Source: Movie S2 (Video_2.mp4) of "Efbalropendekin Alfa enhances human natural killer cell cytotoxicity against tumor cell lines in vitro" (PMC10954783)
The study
The authors test in vitro how XmAb24306, an IL-15/IL-15 receptor alpha-Fc fusion protein, affects the activity of human blood natural killer (NK) cells against tumour cell lines.

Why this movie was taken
It belongs to a set of three: spheroid alone, spheroid with untreated NK cells (probably this one), and spheroid with NK cells treated overnight with 10 µg/ml XmAb24306. HCT116 colorectal cancer cells (CellTrace Far Red, magenta) were seeded at 5,000 per well; on day 3, 100,000 NK cells from a healthy donor (CFSE, green) were added. Single panel; spinning disk confocal, 10x objective, projection of a z-stack (10 µm steps, 140 µm total), one stack every 4 h for approximately 120 h. No clock or scale bar is seen in the frames supplied.

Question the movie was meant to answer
How do the spheroid's outline, size and magenta signal, and the position of the NK cells, behave over time in this condition?

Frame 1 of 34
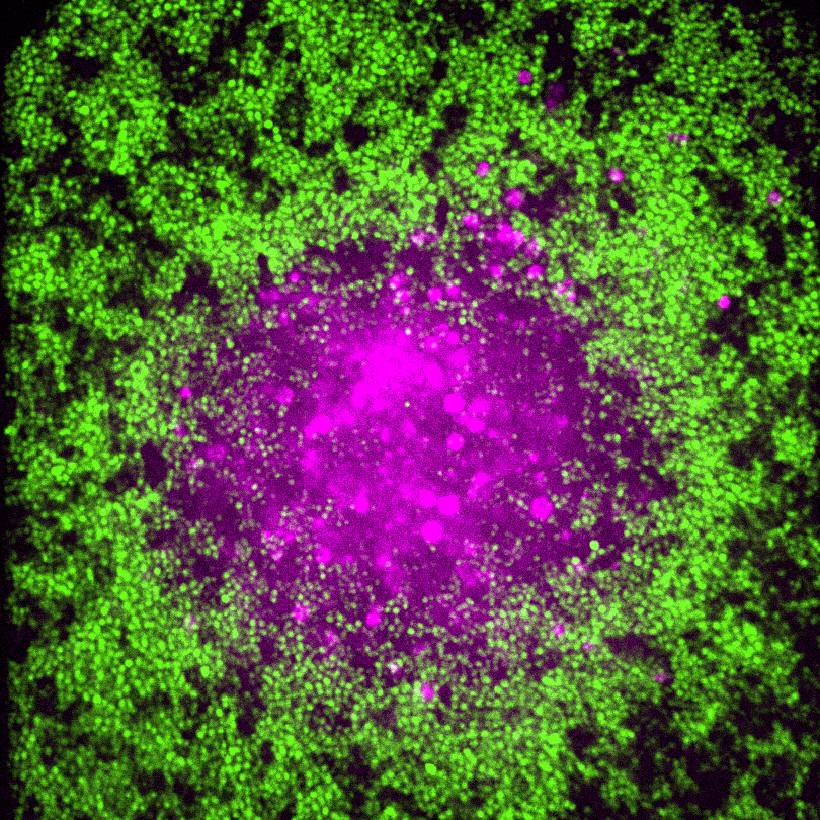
This is a contest between a small tumour and the lymphocytes placed around it. HCT116 cells divided and stuck together for three days to form the spheroid; because CellTrace Far Red is shared out at each division, its dim haze probably comes from proliferating descendants, while the intensely labelled cells and central mass may be slow-cycling or dying cells, or simply thicker tissue. The CFSE-labelled NK cells must crawl to the tumour, form synapses and weigh activating against inhibitory signals before releasing perforin and granzymes. From other work, resting blood NK cells kill solid targets modestly unless primed by cytokines such as IL-15, so this probably untreated condition tests their baseline ability to invade and dismantle the spheroid, at a nominal 20 NK cells per tumour cell seeded.

At the start, the NK cells have settled as a dense carpet of small, mostly round, separate cells, crowding the spheroid margin but sparser over its body. The NK cells overlying the tumour could be on its surface or inside, since the projection merges depths. The spheroid remains one broad mass with an irregular edge; a few strongly labelled tumour cells lie outside it, probably loosely attached or never incorporated. One frame cannot show whether any killing has begun.

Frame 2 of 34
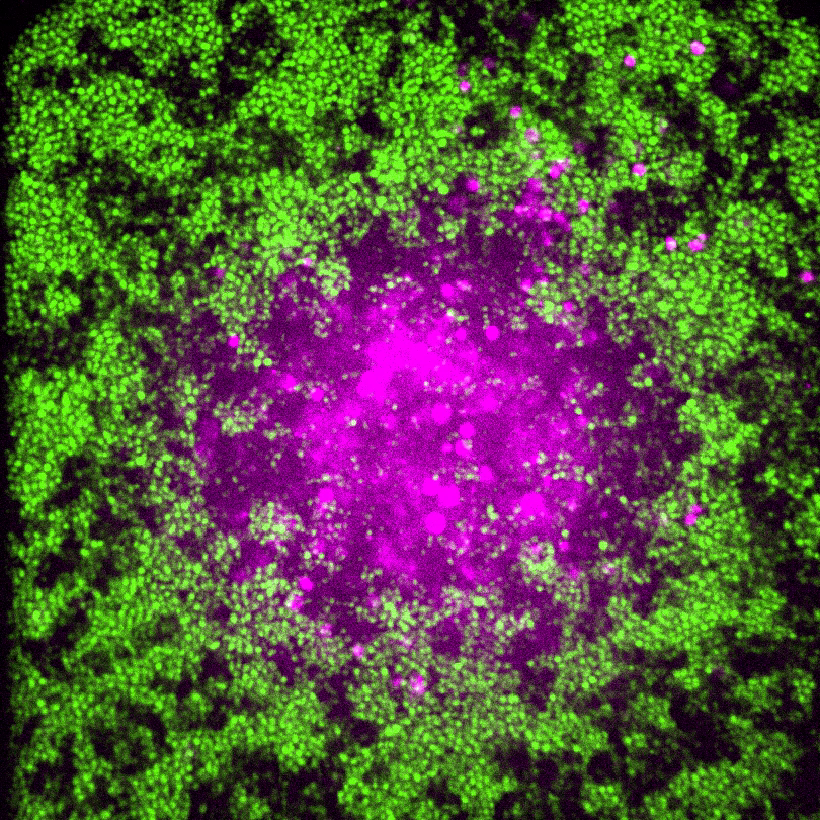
Over these roughly four hours, the NK cells rearrange from a fairly even carpet into clumps, both around the tumour and on it. Over the spheroid, scattered single NK cells give way to small clusters, and bare gaps open between the patches outside. Active crawling followed by sticking probably drives this: in other work, lymphocytes hold each other and their targets through LFA-1 binding ICAM-1. Passive settling and drift could contribute, and four-hour sampling is too coarse to follow individual NK cells. Clustering at the tumour shows contact or close proximity, but not synapses or depth of invasion.

The spheroid keeps its broad outline and strongly labelled core, and several large, intensely labelled cells remain in nearly the same places, so no large-scale killing is apparent. The loose tumour cells beyond its margin have changed position, more than the core has. They are probably weakly anchored and carried by drift or jostled by NK cells; detachment caused by NK attack is possible but not demonstrated.

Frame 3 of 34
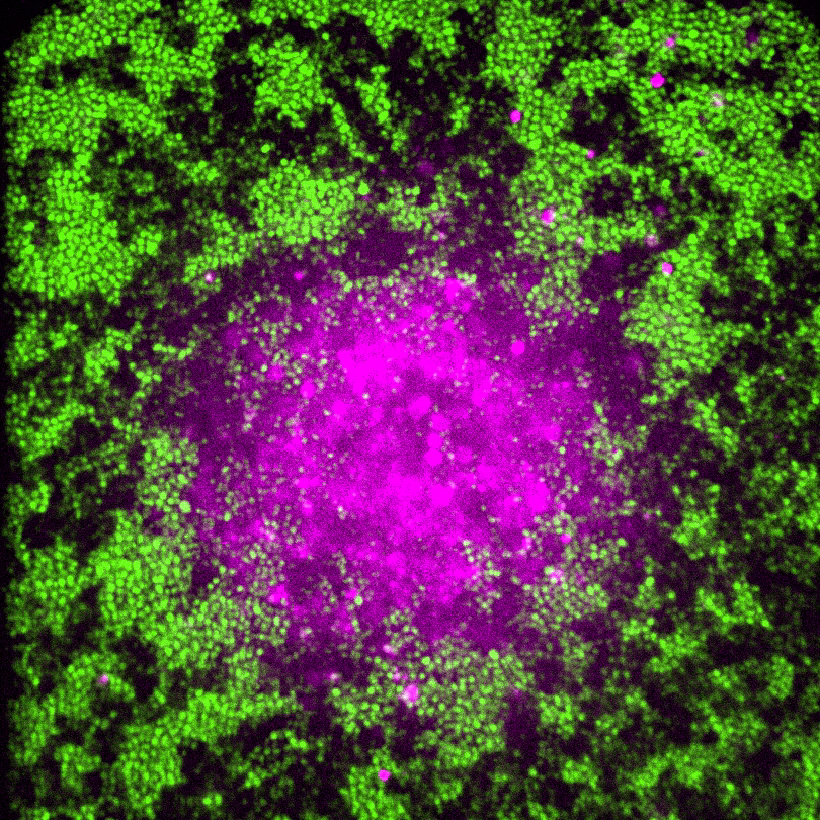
The NK cells keep sorting into cohesive islands: packed patches sharpen beside the spheroid while wider gaps open, especially between the patches on its upper side. Persistent adhesion between crawling cells probably drives this, although drift could also gather them. Because patches form away from the tumour as well as against it, the pattern suggests NK cells sticking to one another more than directed recruitment. Over the tumour, NK cells remain much sparser, mostly singles and loose groups, with no sign of mass entry.

The knot of loose tumour cells beyond the upper right margin has largely gone, leaving a few scattered cells. Exposed cells like these would be easy NK targets, and lysis would release their dye, but dispersal or rejoining the spheroid fits equally well. The spheroid itself persists; its strong label now spreads more broadly through the centre and many intensely labelled cells have shifted. That suggests compaction, internal rearrangement or a slight rotation rather than tumour loss.

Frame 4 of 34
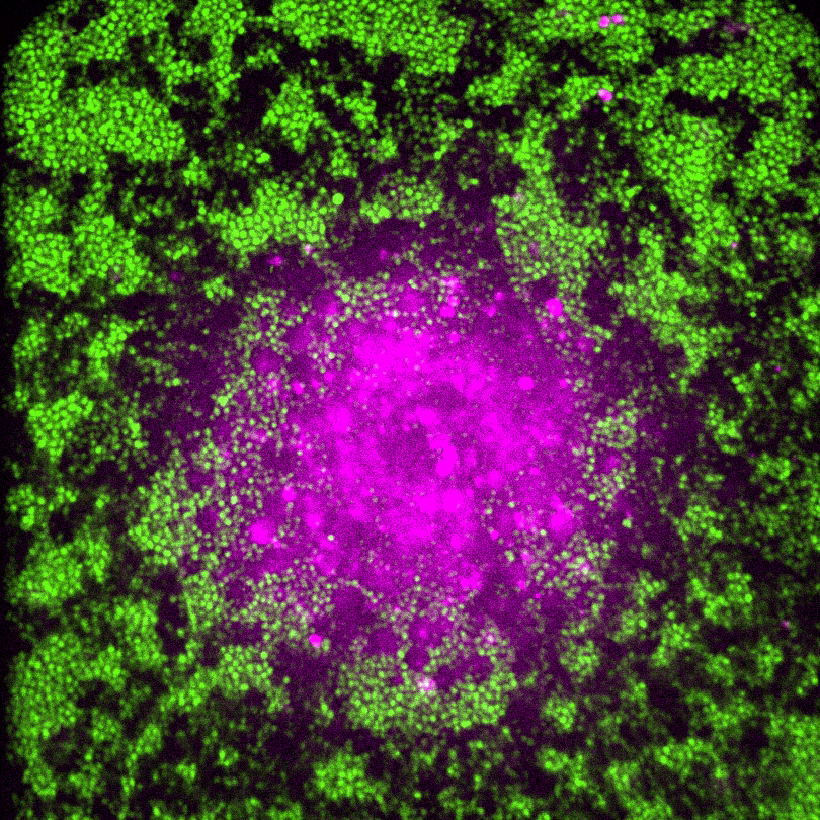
The NK cell islands prove dynamic, with neighbours repeatedly gaining and losing contact. Beside the spheroid's upper right margin, loosely joined NK cells have condensed into one sharp-edged sheet, while the compact patch just outside it has become narrower and more ragged. Below the tumour, another group is now packed into a crescent along the margin. Weak, reversible adhesion between motile cells would produce this, so my earlier "persistent adhesion" was too strong; drift may still contribute. NK cells remain sparse over the core and denser around its flanks, so contact is mainly peripheral, with no evident mass infiltration.

Fewer intensely labelled tumour cells remain scattered among the NK cells at the upper right, and their positions have changed too much to match individuals. Killing could remove them, but so could displacement. The spheroid keeps its breadth and strong label. Its brightest regions are redistributed around a dimmer centre, probably through tumour cell rearrangement or slight rolling, and no collapse or fragmentation accompanies this.

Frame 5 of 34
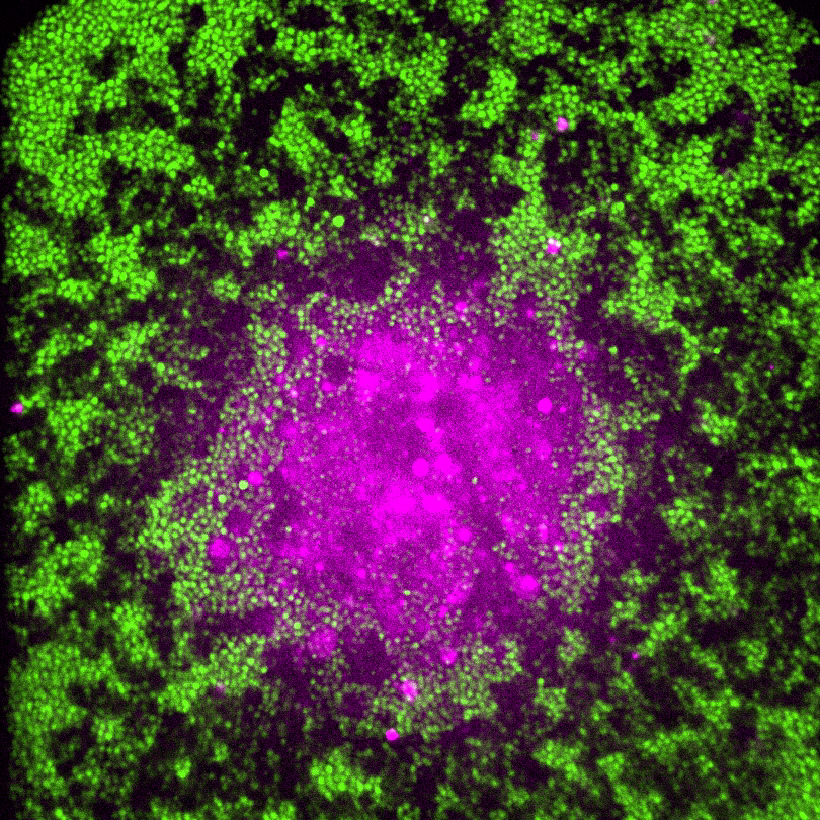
The NK cells now form a fuller collar around the tumour: the band along its left flank has thickened and become more continuous, and another has filled in along the right flank, while the centre still holds mostly scattered single cells. Crawling NK cells may be held there by tumour contact, but cells settling or sliding down a domed spheroid would also gather on its flanks, so this is not proof of infiltration. Beyond the collar, contacts stay reversible: the packed island above the upper left margin has shrunk and loosened, and the sheet at the upper right has lost its sharp edge.

The tumour keeps its breadth, but its strongly labelled core looks somewhat patchier and less intense. Dye loss from dying cells, rearrangement or slight rolling could each explain that. What is probably the same intensely labelled body has sat among NK cells at the lower margin since the start, about 16 hours, so crowding by NK cells has not quickly destroyed it. A second body lies just outside it, and others lie among NK cells at the upper right, consistent with loosely attached or displaced tumour cells. Lysis remains unproven.

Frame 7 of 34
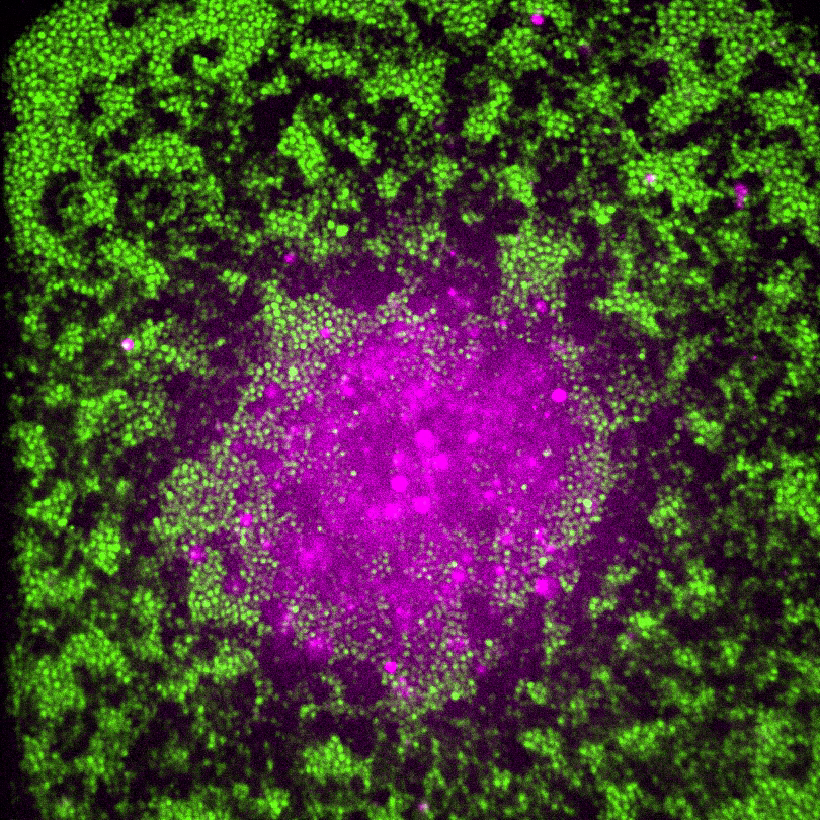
The NK cells are extending their hold from the spheroid's flanks onto its lower face and upper left shoulder. Single NK cells are now more numerous over the lower tumour, and a packed patch has filled the upper left margin, while the central core stays sparsely covered. Adhesion to tumour cells would retain crawling NK cells there, though local reshuffling contributes: the sheet at the upper right has lost its outer extension and become a compact patch. Depth remains unresolved.

The tumour keeps its breadth, but the broad, strongly labelled patches in its core have faded into a more even haze with a few discrete bright cells. This continues the dimming already suspected; dye loss from dying cells, dilution by division, bleaching or reorganisation could cause it. Among the outer NK cells at the upper right, what is probably the same compact labelled body has become elongated and uneven. It may be a dying tumour cell, but a deforming clump is equally possible. Killing remains unproven.

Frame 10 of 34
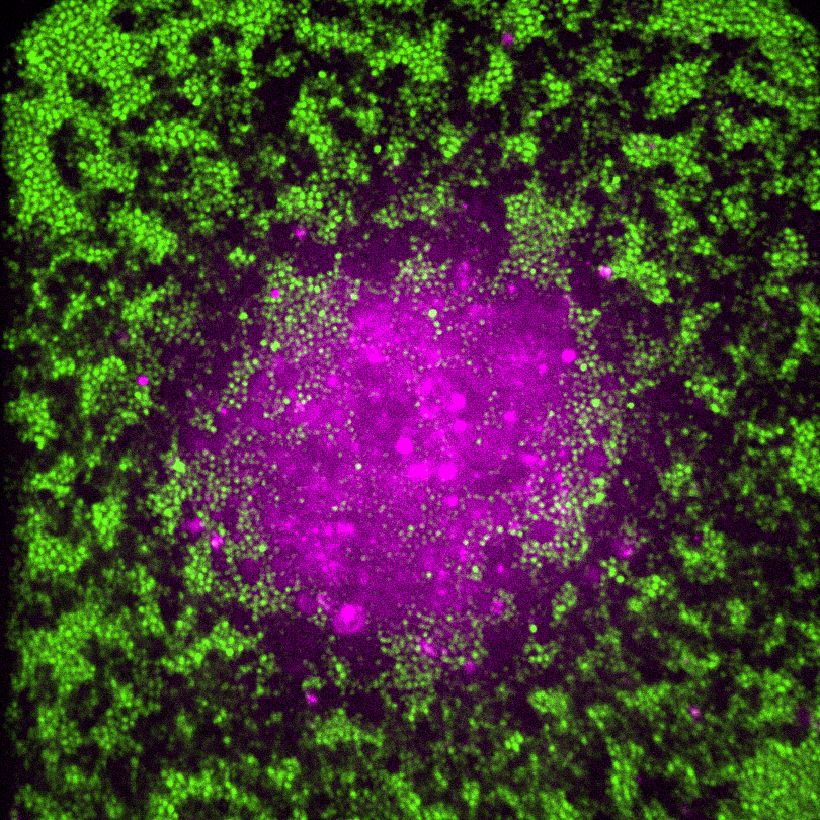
The NK cells' hold on the tumour proves reversible: over these roughly 12 hours, the packed patches on the left flank loosen into spaced single cells and the upper left shoulder patch thins, while more NK cells gather on the lower right flank. They are probably crawling and exchanging weak contacts rather than advancing as a front. Several islands away from the tumour keep recognisable shapes and places relative to one another, so NK cells there are now reshuffling less.

The spheroid keeps its breadth and a cluster of intensely labelled central cells, which holds its place in the tissue; the displacement in the last four hours is shared equally by the core and the distant NK islands, so the whole field moved, not the tumour. Strong patches return in the upper core and brighten at the lower left, so the earlier dimming was not steady dye loss and fits rearrangement or changing depth better. At the lower left margin, a faint mass becomes a large, bright, rounded body, perhaps a tumour clump bulging out or rising, or swelling dying cells. One labelled body, probably the same, stays compact among NK cells left of the tumour for about eight hours, so proximity alone brings no rapid lysis.

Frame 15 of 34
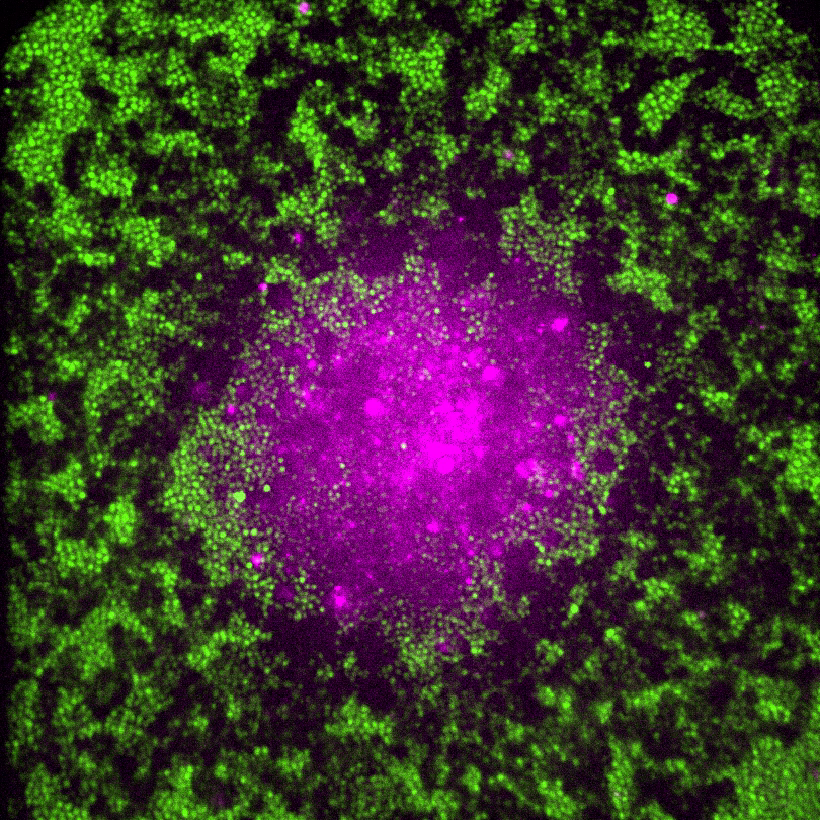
The NK cells rebuild their hold on the left flank over these roughly 20 hours. Spaced cells there close into a packed sheet by about halfway through and stay together, while others thicken the upper left shoulder more gradually. Adhesion among crawling NK cells, perhaps plus tumour contact, would hold this collar. Just outside the lower left margin, another patch gathers and then loosens, so contacts remain reversible, and the core is still sparsely covered.

Inside the tumour, strong label shifts from scattered patches to one central mass, most prominent in the last eight hours, while the periphery becomes more evenly dim. Compaction into a thicker centre would do this, as would dye-retaining cells gathering there or peripheral dye loss. The labelled outline draws in evenly from all sides, by almost a tenth in diameter, which fits compaction or a dimming rim; the broad haze persists, so the tumour has not collapsed.

At the lower left margin, the large rounded body becomes a smaller, irregular, fragmented remnant. This resembles a dying or dispersing clump, but sinking or turning also fits. Nearby, probably the same compact labelled body survives throughout among NK cells, so contact still does not guarantee rapid lysis.

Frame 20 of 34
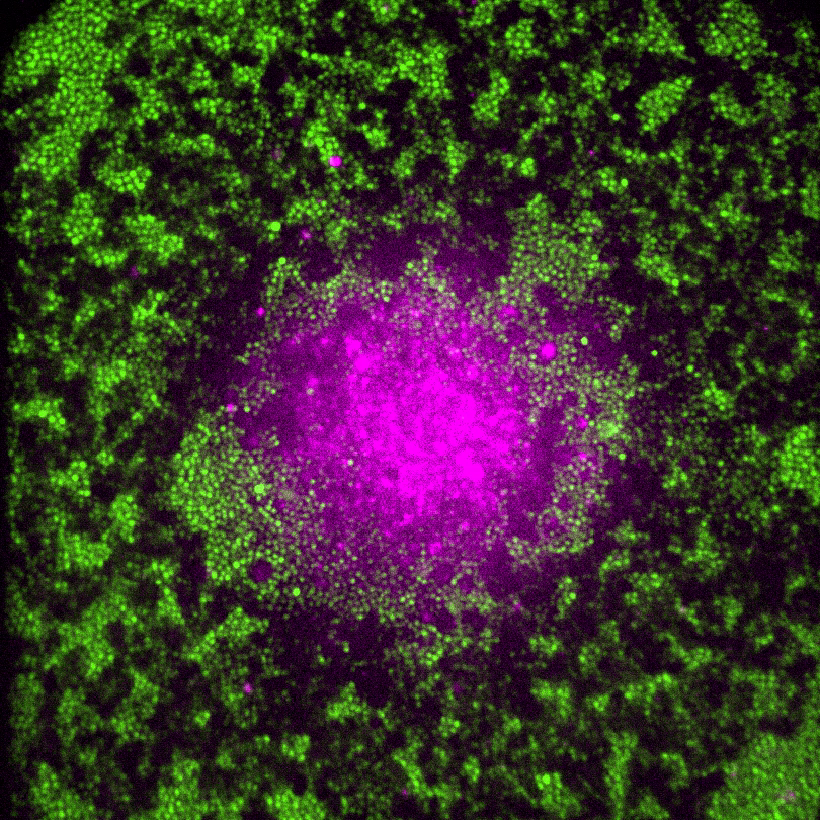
The spheroid appears to be drawing its label inward while NK cells close ranks around it. The strongly labelled core expands, mostly in the second half of these roughly 20 hours, into a broad, granular mass, and the haze at the margins weakens, narrowing the labelled outline by a further 7% in diameter. CellTrace is not replenished, so this brightening cannot be new dye: tumour cells are probably compacting or stacking more thickly, though a depth change is possible. The same study's spheroid-alone movie also dims at its rim and concentrates label centrally, so the tumour can do this without NK cells; killing of outer cells could add to it here but is not needed and remains unproven.

NK cells thicken the upper right shoulder late on, join it to the right flank, and spread along the lower margin; the left sheet persists. The central core is now almost bare of visible NK cells, although strong tumour label could mask some.

At the lower left margin, the clump remnant fades to a trace within about eight hours, is gone by twelve and does not return. The long-lived labelled body nearby vanishes only in the last four: delayed lysis or detachment would fit.

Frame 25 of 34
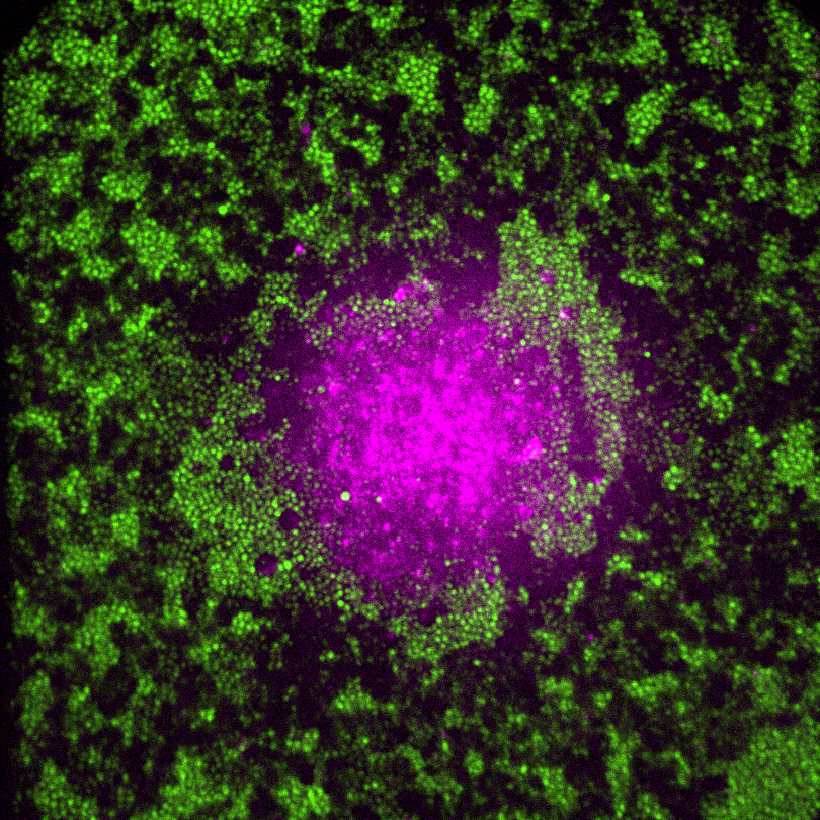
The tumour cells' inward concentration of label levels off: the strongly labelled core brightens a little more over the first 12 hours, then eases, and over these roughly 20 hours it holds about the same width while its texture grows grainier. The dim skirt recedes on one side only. Its left edge draws in by about a fifth of its distance from the core, whereas the right edge stays put. Little NK cover lies on that left strip, so the retreat is probably real. Adhesion and contraction between tumour cells, probably cadherin and actomyosin based, could pull a margin inward like this; loss of dim outer cells, killed or detached, or a slight tilt would look similar.

The NK cells reorganise around the core without entering en masse. On the right they condense into a continuous band, increasingly set apart from the strong core by a sparse strip. Below, scattered cells gather into one patch, exposing tumour beside it, while the left sheet loosens outward in the last eight hours. One unusually CFSE-bright body, probably the same throughout, leaves the left sheet's inner edge and travels roughly ten NK-cell widths to the core's lower left edge; it may be an NK cell or clump crawling or carried inward. Rounded, weakly labelled gaps in the left sheet are wider than NK cells, so they may hold dye-diluted tumour cells.

A labelled clump reaches the upper margin late and stays among NK cells, while an isolated body beyond the tumour vanishes within about eight hours. Any killing therefore remains limited or hidden.

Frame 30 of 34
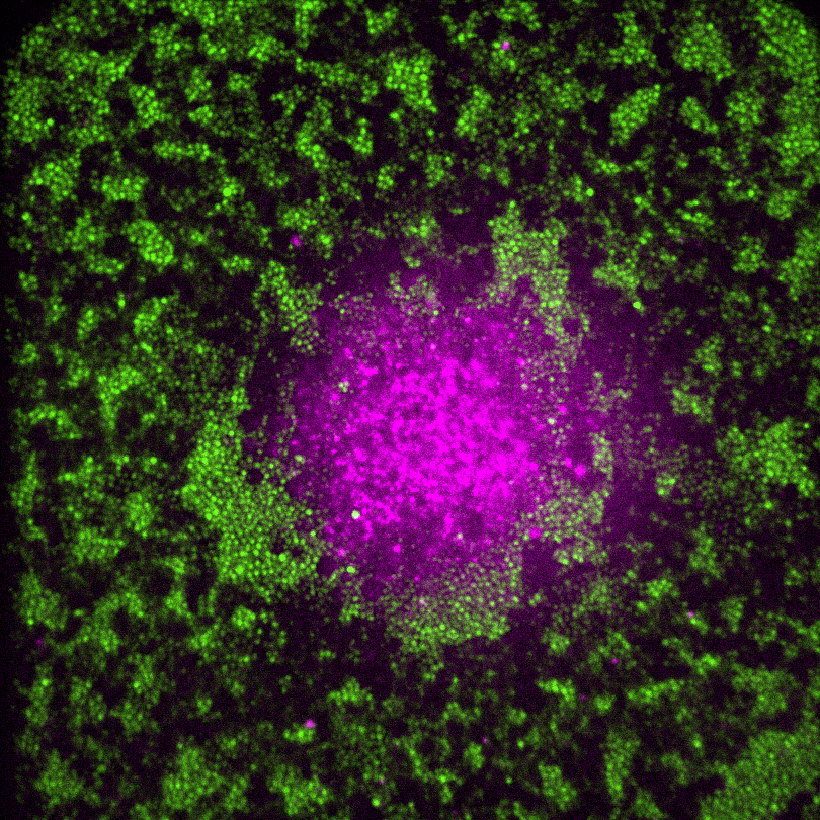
The NK cells lose their continuous hold on the tumour's right side. Over these roughly 20 hours, the band there thins, breaks from the upper right sheet within about eight hours, then fragments into scattered cells, while that sheet narrows. On the left, loosened NK cells reassemble into a dense sheet with a sharper inner edge, and below they spread into a broader patch along the margin. Reversible adhesion between crawling cells would allow both; slipping of the tumour surface beneath them may also displace them.

As NK cells clear on the right, they expose a broad, weakly labelled skirt that was already there. On the left, the skirt stays narrow, reaching about a quarter less far from the core than on the right, even where NK cells are sparse. The tumour has therefore become lopsided, through retreat, loss of dim cells or tilt; the skirt's smooth haze may include out-of-focus light from deeper tissue. Wide rounded gaps in the upper right sheet may be dye-diluted tumour cells pushing through.

The core keeps its breadth but becomes more granular, perhaps as dye-retaining cells separate among dimmer neighbours. The labelled clump at the upper margin disappears within about eight hours; local killing or detachment would fit, but the tumour is not collapsing.

